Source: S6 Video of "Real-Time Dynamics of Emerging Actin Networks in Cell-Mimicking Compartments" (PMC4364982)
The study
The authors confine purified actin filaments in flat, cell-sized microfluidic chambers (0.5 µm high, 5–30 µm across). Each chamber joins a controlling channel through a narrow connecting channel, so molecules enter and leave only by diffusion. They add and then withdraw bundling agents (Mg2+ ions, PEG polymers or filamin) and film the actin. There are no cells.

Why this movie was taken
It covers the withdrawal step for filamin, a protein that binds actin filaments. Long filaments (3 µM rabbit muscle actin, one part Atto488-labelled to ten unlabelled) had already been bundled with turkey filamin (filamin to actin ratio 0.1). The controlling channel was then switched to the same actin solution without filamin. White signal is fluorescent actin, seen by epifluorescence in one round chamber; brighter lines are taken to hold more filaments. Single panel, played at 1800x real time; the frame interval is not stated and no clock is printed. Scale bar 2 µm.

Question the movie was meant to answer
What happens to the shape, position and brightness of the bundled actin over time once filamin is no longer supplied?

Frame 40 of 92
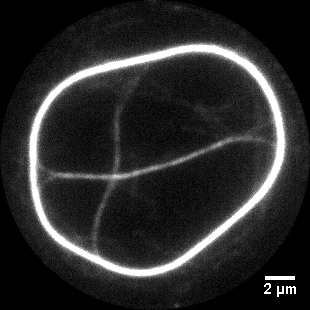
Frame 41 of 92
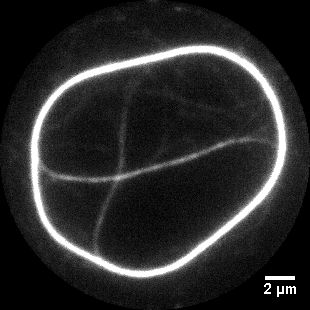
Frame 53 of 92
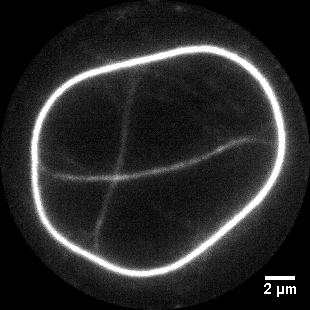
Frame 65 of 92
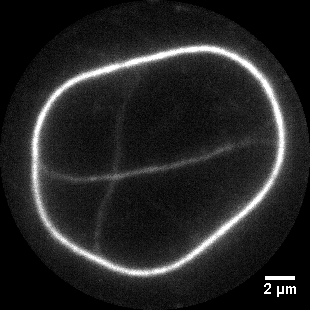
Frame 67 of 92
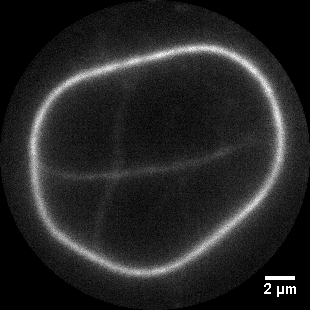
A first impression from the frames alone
The crossing loses its corner and its bright point, suggesting the node uncouples when the fork branch is lost. Seen: through frame 40 the longer strand runs almost straight from its fork to the node and has its lowest point at the bright node, where the shorter strand also changes direction. At frame 41, when one fork branch is lost, the near-end segment becomes a smooth sag. Its lowest point shifts toward the ring and stays well to the node's ring side by frames 65-92. The shorter strand then crosses with little or no corner, and by frames 80-92 the crossing barely stands out from the longer strand. Inference: until frame 40 the shorter strand and the two-branched fork may have loaded the longer strand at a bridged node. Losing a branch, node bridges or both would change the end angle and let the strands bend independently. The notes treated the node as still joined, but an overlap of two strands in a 0.5 µm layer could look joined without any bridge. Loss of the fork branch alone would also change the sag, and the shorter strand's dimming would weaken the node's brightness anyway.

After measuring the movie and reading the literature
One actin crossing straightens slowly without clear separation
At the one crossing filmed after filamin withdrawal, the bend in the longer actin strand shifted gradually from the crossing to a sag beside the ring while the shorter strand kept some bend there, so the film shows a change of shape and does not show whether the two strands came apart.

What cannot be tested comes first: this is one crossing in one movie, with unlabelled filamin, no force measurement and no other filamin withdrawal film containing crossing strands. The test linking wall angle to corner frame by frame came out against a direct link (rho 0.07).

The network is a bright actin ring crossed by two thin strands. The first reader saw the crossing lose its corner and bright point from frame 41 and suggested the strands uncoupled when one fork limb was lost.

Half of this holds. The longer strand's bend at the crossing falls from 16° to 4-5°, while a bend 32 px nearer the ring grows from 2° to about 20°. Part begins at 41-46, but half is lost only around 47-58. The fork limb missing at 41 is visible again at 42-44 and faint by 45-50. The picture also jumps at 41, a rigid shift that leaves angles alone.

The shorter strand did not become smooth. Its bend at the crossing falls from 23° to 10°, then is 12-20°; it is 8° or more in 48 of 51 frames from 41 on, and its sharpest nearby bend is within 5 px of the crossing in 7 of 7 windows. Synthetic smooth and bent strands were told apart. However, the strand bends comparably elsewhere in some windows, so this is not proof of a bond.

Brightness does not settle the matter. One measure stays near a simple overlap until frame 86; another shows some excess over overlap in frames 35-79. All three measures drop in frames 87-92, six frames of a dim crossing. This leaves late weakening possible at about 0.24.

My commitment, at 0.55, is gradual relaxation of the longer strand, its bend moving into the segment beside the ring as the angle there changes from 2° to 12°. Lower tension is inferred. Two supports I considered failed: the near segment is no looser at the end than at the start, and it dims no more than the far end. The far-side slope changes as well.

The proposed displacement correlation cannot decide, because steeply crossing strands report different components of node motion. Labelled filamin or pulling one strand would be needed.

The source paper calls filamin networks intact after 12 h and describes node tension and its release only for Mg2+. The detailed change here is not reported in what I read, but it is a small, unreplicated case of network relaxation.

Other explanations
1. Node bridges lost at 41, strands independent (first reader): about 0.07. For: both kinks start falling at 41-46 (p=0.026, 0.002). Against: most of the longer strand's kink survives 41-44; a bend at the crossing remains in the shorter strand (48 of 51 frames); node brightness does not drop at 41.

2. Gradual weakening or late release of a bridged node: about 0.24. For: longer strand's kink reaches background; node excess falls from 54.6 to 10.0 (to 18%) while the shorter strand falls from 49.2 to 22.1 (45%); all three brightness measures drop at 87-92. Against: 6 frames of one dim crossing; flanks of unequal brightness; two strands that still overlap should still sum, so release alone does not predict a deficit.

3. Bare overlap, never bridged: about 0.10. For: peak brightness near the sum, and bends elsewhere on the shorter strand are as large in some windows. Against: both strands bend at one point at 35-40; a check excess above the shorter strand in 35-79. Unlabelled filamin adds no signal, so brightness cannot exclude a bridge.

4. Jump, focus or display artefact: about 0.04. The jump is real but rigid; sharpness at 35-46 is 5.74-5.85, yet bends change.

The proposed displacement test is not decisive: steeply crossing strands report different components of node motion. Measured rho -0.94 (n=6), -0.38 (p=0.06, n=26), 0.17 (p=0.41, n=25). Taken at face value that is a loss of correlation, in the first reader's favour; I give it little weight (6 frames, geometric cross-talk). Upper and lower halves of the shorter strand: rho -0.09, -0.03, then -0.50 (p=0.01) late; compatible with a held point, not proof. Kinks of the two strands do not co-vary: -0.43, 0.15, 0.02 (all n.s.).

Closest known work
Nearest: PMC4364982 (source, opened). Same device; tension at nodes and relaxation with buckling links on Mg2+ withdrawal. What is left as new: a slow shape change at 1 crossing of a filamin network the authors call intact; the cause is untested.

PMC4556452 (opened, keyword passages): Mg2+ bundles on pillars outlast ion removal; no single crossing followed.
PMC8341456 (opened, keyword passages): actin-microtubule networks keep rearranging, interpreted as stress relief, after ion concentration falls; bulk, cation-driven.
PMC2635933 (opened, keyword passages): filamin networks and bundles by rheology; no washout, no junction imaged.

The 8 searches (32-34 and their openings; 7 returned lists) found no paper following one filamin crossing through withdrawal; this is limited to open-access titles and abstracts.

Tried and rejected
Selective thinning of the near segment: dropped, the far end loses as much. Looser near segment or upper shorter strand after 40: dropped, frames 1-8 are as mobile as some or all later windows. Sideways-displacement correlation: uninformative by geometry and sample size. Offset arms as cause of the late brightness drop: arms meet within about 3 px in all windows. Pinned point as a fluctuation minimum: none clear. The first kink/brightness script failed on missing points, rerun with filling. Frames 9-34 and 67 give no usable kinks (focus).

